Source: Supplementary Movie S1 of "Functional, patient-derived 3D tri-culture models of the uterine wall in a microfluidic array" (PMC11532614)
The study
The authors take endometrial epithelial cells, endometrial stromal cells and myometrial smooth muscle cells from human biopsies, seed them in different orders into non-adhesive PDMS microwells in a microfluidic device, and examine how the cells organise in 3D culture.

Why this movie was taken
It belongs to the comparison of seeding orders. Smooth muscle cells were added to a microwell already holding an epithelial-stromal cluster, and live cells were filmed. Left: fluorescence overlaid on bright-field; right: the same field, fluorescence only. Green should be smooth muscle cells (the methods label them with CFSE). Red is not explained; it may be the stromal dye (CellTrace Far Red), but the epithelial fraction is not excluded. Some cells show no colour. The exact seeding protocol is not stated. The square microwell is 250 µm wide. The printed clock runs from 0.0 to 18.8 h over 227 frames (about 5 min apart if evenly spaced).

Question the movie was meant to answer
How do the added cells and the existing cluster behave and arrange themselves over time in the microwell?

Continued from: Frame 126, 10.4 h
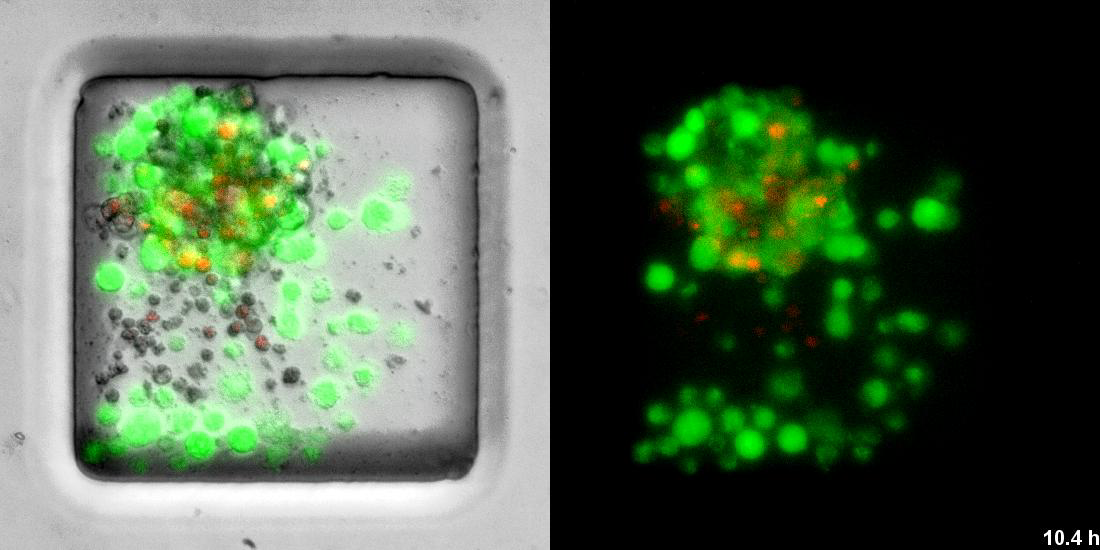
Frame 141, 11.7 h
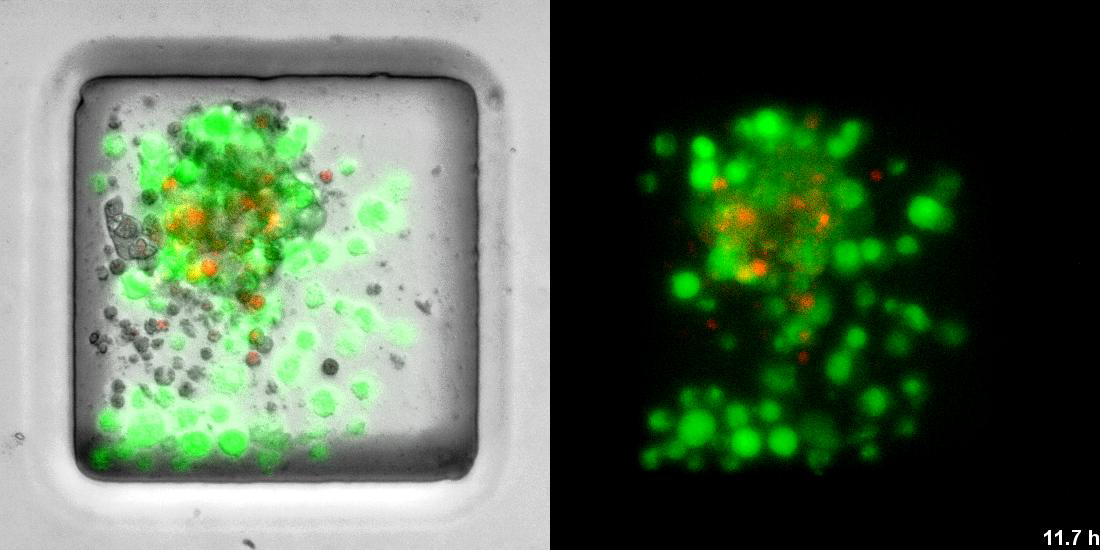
The cluster cannot hold its rounded shape: it draws away from the crowded walls while a new tail extends toward the distant-wall bank. CFSE-labelled and second-dye cells bulge out together, lengthening the tail by roughly 30 µm by 11.2 h; by 11.7 h it has thinned into a string. Its junctions probably yield more than they contract, so the rounding I reported at 10.4 h was temporary, although tipping or settling could contribute.

The cluster is also still fluid inside. One second-dye cell travels about 50 µm from the far end to the crowded flank, mostly after 10.8 h, while another near the open flank barely moves. Cells must therefore be changing neighbours or sliding over one another, rather than simply turning as a block.

Smooth muscle attachment remains uneven. A lone cell on the crowded side steadily closes about 15 µm, but a pair that lines up with the open flank by 11.0 h slips back toward the bank. The bank stays put, and the unlabelled clump on the crowded side remains distinct.

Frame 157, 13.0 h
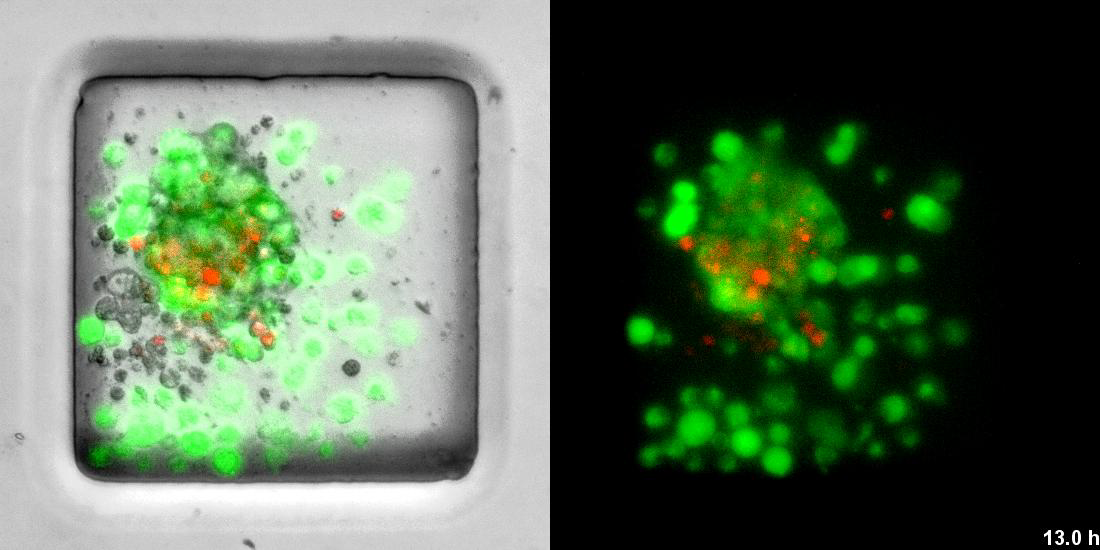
The endometrial cluster closes on its own tail in one late lurch and rounds up. The tail, still a string of second-dye and CFSE-labelled cells at 12.6 h, bunches at the cluster's near end by 13.0 h, mainly because the body moves toward it. The body hardly advances until 12.8 h; then its core shifts roughly 20–25 µm within about ten minutes, while its far-end cell and crowded-flank chain shift about 30 µm. Surviving junctions could pull body and tail together, with cortical tension smoothing the open flank. However, the unlabelled clump and a lone smooth muscle cell by the crowded wall shift about 25 µm in nearly the same direction at the same moment. An attachment giving way, followed by tipping or local flow, therefore fits better than steady contraction alone. The distant-wall bank stays put.

Attachment is still being sorted at the edge. A bright smooth muscle chain on the crowded flank travels with the cluster and tightens. The second-dye cell that came round from the far end brushes the core at about 12.0 h, then stands clear beside the chain by 12.3 h without its CFSE overlap, so that overlap was probably stacking. On the open flank, one smooth muscle cell closes onto the rim, but the coat remains incomplete.

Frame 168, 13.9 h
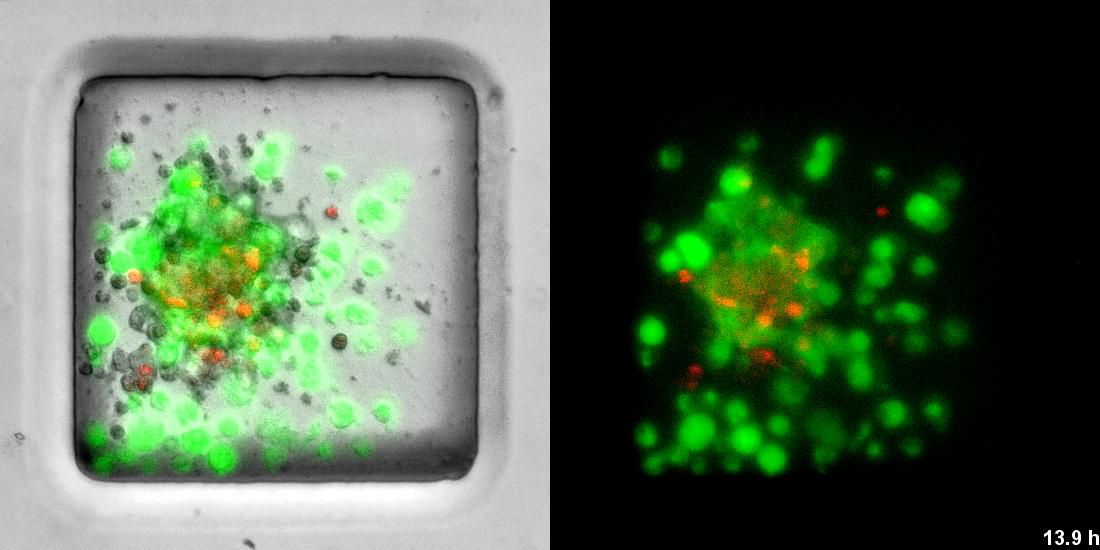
The endometrial cluster keeps advancing toward the distant-wall bank and takes its attached cells along. Its core and a second-dye pair move roughly 20–25 µm, fairly steadily, and close the gap to the remaining tail by 13.9 h. The CFSE-labelled cell at the far end and the crowded-flank chain with its second-dye neighbour travel similar distances, whereas the bank and outlying cells barely shift. That difference favours adhesion and pulling over bulk flow, though the cluster could be tipping.

The rounding I reported at 13.0 h did not last: the outline becomes angular, with bright smooth muscle cells at two of its corners. Uneven contraction between anchored cells could do this. The crowded-flank chain loosens into three bodies, then regroups.

Near the tail, a smooth muscle cell separates from the mixed-dye rim at about 13.3 h, so at least part of that overlap was stacking. The unlabelled clump splits up, and unlabelled cells show on the open shoulder, so the coat remains incomplete.

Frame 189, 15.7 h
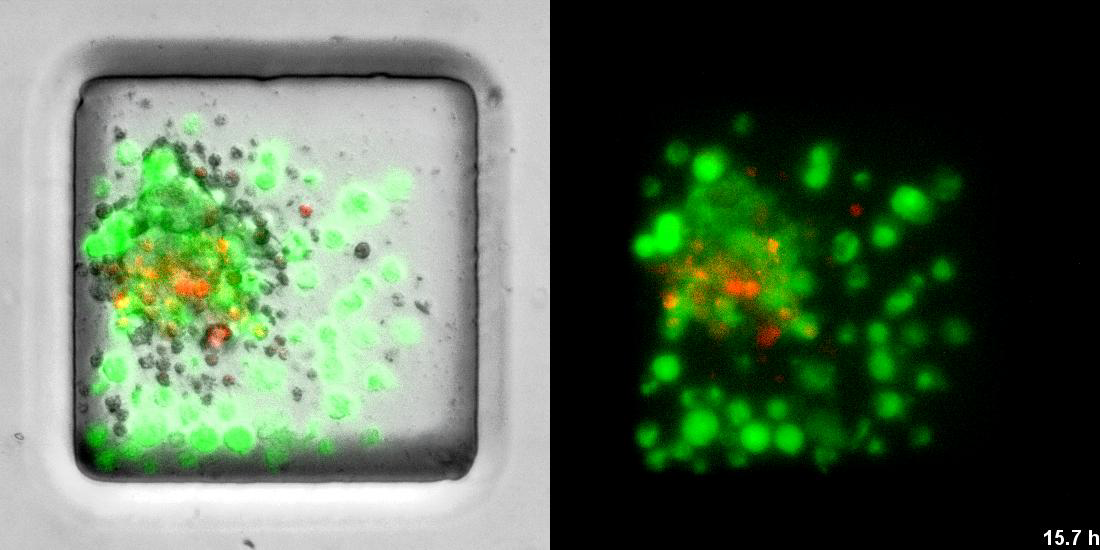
The endometrial cluster reverses its advance toward the distant-wall bank and pulls back to the crowded wall, carrying only its better-attached smooth muscle cells. It wavers at first, then retreats roughly 12–16 µm after 15.3 h. The far-end CFSE-labelled cell, the crowded-flank chain and a second-dye cell on the open flank all end about 20 µm from their starting places. The chain has now survived several such shifts, so its adhesion is probably durable. The bank hardly moves, and smooth muscle cells beyond the open flank show no shared drift, which argues against bulk flow. Uneven contraction or new wall-side contacts could drive this, though rolling or settling remains possible.

The unlabelled cells of the broken-up clump seem to be taken in as well. At about 14.6 h they stretch in a string between the wall side and the near end; by 14.9 h they gather against the cluster, and by 15.4 h they can no longer be told apart from it. Inside, two second-dye cells close from roughly 20 µm apart to touching, mostly late, suggesting local compaction or sorting, or alignment in depth.

Attachment elsewhere still fails. A smooth muscle cell by the crowded wall meets the near end at about 14.5 h, then slips off toward the bank. Loose unlabelled bodies, probably shed or poorly adhesive, fringe the mass, and the coat remains incomplete.

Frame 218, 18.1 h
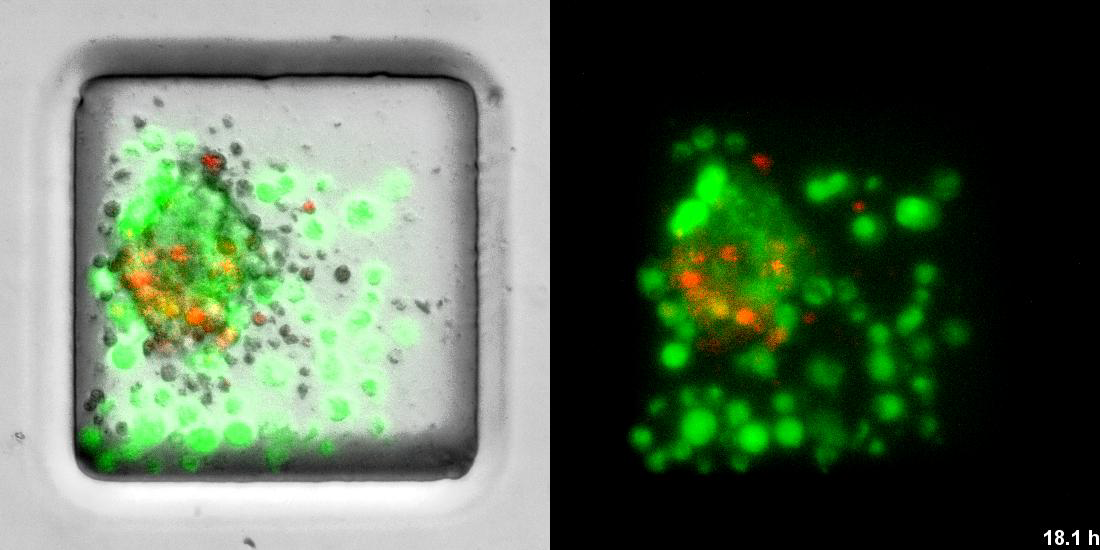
The smooth muscle cells on the crowded flank are consolidating into a tighter partial cover. Between about 16.1 and 17.2 h the chain draws off the wall and meets the far-end CFSE-labelled cell in one row. By 18.1 h the row has condensed into two bright, elongated bodies about 20 µm from where the chain began. Cadherin contacts shortened by actomyosin would explain this, although crowding or overlap in depth could also make the cells look elongated.

The endometrial mass tapers into a narrower outline, but its interior remains mobile. The two second-dye cells I saw meet at 15.7 h appear to part to roughly 40 µm, mostly by 17.2 h, so their contact was not lasting sorting.

On the open flank, a smooth muscle cell closes on the rim by 16.8 h, then slips toward the near end. With the opposite flank's chain moving toward the far end, partial rolling may contribute. The distant-wall bank stays put, and second-dye cells remain exposed near the cluster's near end, so the coat is still incomplete.

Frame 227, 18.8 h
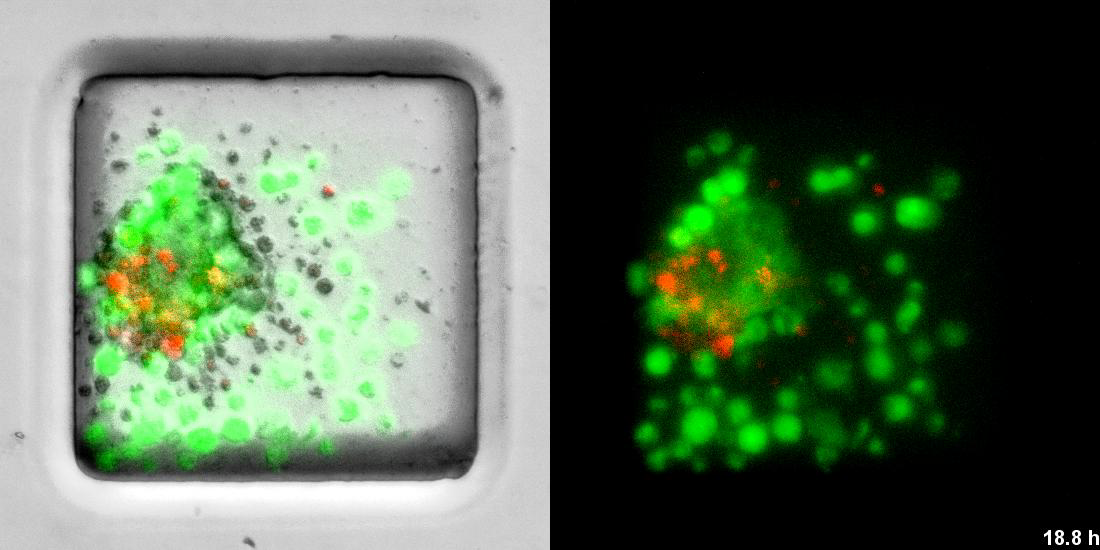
The endometrial cluster ends the movie pivoting toward the crowded wall as a cohesive but still mobile mass. Second-dye cells near that wall shift roughly 15 µm toward it, mostly by 18.5 h, while the far-end smooth muscle row later edges the other way. A CFSE-labelled cell on the open flank slides nearly 30 µm toward the near end. This shared turning suggests adhesion transmits force through the mass; rolling or uneven contraction could drive it. The distant-wall bank stays still.

Some cells also move within the rim: one second-dye cell travels about 30 µm along the near end until it meets or overlaps another.

After 18.7 h, the two bright smooth muscle bodies resolve into about four rounder ones, so the condensation I reported at 18.1 h was largely overlapping cells. Beyond the far end, a second-dye body gives way to faint specks, possibly a dying cell fragmenting or one leaving focus.

By 18.8 h, smooth muscle cells partly border the cluster, but second-dye cells remain exposed and many smooth muscle cells stay outside. Depth overlap leaves mixing unresolved.

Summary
On a surface that offers almost no grip, these cells gain anchorage mainly from one another, probably through cadherin contacts tightened by actomyosin. At 0.0 h, round CFSE-labelled smooth muscle cells are scattered around a dense, irregular endometrial mass. That mass folds into a column by 0.6 h, and nearby smooth muscle cells gather between about 0.6 and 1.9 h, singly or in small groups. Many contacts slip or break. By 7.9 h the mass has met the clump by the crowded wall. CFSE signal over its centre, absent at first, builds up steeply until about 10.4 h and then levels off. By 13.0 h it is an oval cluster roughly 90 by 120 µm with CFSE signal over most of it. The cluster does not settle: it extends and reabsorbs tails (9–13 h), advances toward the distant-wall bank, pulls back by 15.7 h, and ends tapered against the crowded wall at 18.8 h. Contraction through uneven contacts could drive this, though rolling, settling and local flow remain possible, especially for a shift of over 20 µm within about ten minutes just before 13.0 h. The distant-wall bank hardly moves.

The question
The movie answers this partly. The existing cluster is active: it compacts, takes in neighbouring cells, changes shape and moves. Smooth muscle cells near it are recruited piecemeal, while many farther away remain outside. Between 0.0 and 13.0 h, the crowded side and far end lose most of their scattered smooth muscle cells, but about a dozen of some twenty remain beyond the open flank, as does the bank. At 18.8 h, bright smooth muscle cells border the far-end flank, but second-dye cells remain exposed near the wall and near end. This is a partial, uneven cover, not a demonstrated myometrium-like shell. Mammary lines took about 12–30 h just to aggregate without adhesion (PMC6361217), so the arrangement may be unfinished. Depth overlap leaves coating and mixing unresolved, and the uncertain second dye prevents separating epithelium from stroma. Without other seeding orders, the movie cannot show an effect of order.

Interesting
1. CFSE signal is diffuse over the cluster but discrete in outside cells (10.4 to 18.8 h). It fills a CFSE-poor centre as broad patches, mostly by 10.4 h, while the bank's brightness changes little, so a general change in exposure is unlikely. Smooth muscle cells may flatten over the mass or enter it; out-of-focus cells, or uptake of labelled debris, could look the same. Confidence in the pattern is high, in its cause low. Confocal sections with smooth muscle nuclear and membrane reporters would distinguish these.

2. The cluster ends lopsided: second-dye cells concentrate toward the crowded wall and near end, while the rest shows mainly CFSE haze. This could be side-by-side sorting through differing adhesion or tension, or tilting. Confidence is low to moderate. Replicate wells imaged in 3D, with cadherin blocking or myosin inhibition, would test it.

3. The distant-wall bank shifts by only about 15 µm or less after 1.9 h, while small dark bodies fringe the cluster late. The bank's cells may be out of reach, stuck to the wall or poorly viable, and the bodies may be shed dying cells. Confidence is high in the bank's near-immobility, low in both explanations. Viability and caspase dyes, plus different wall coatings and starting distances, would separate them.

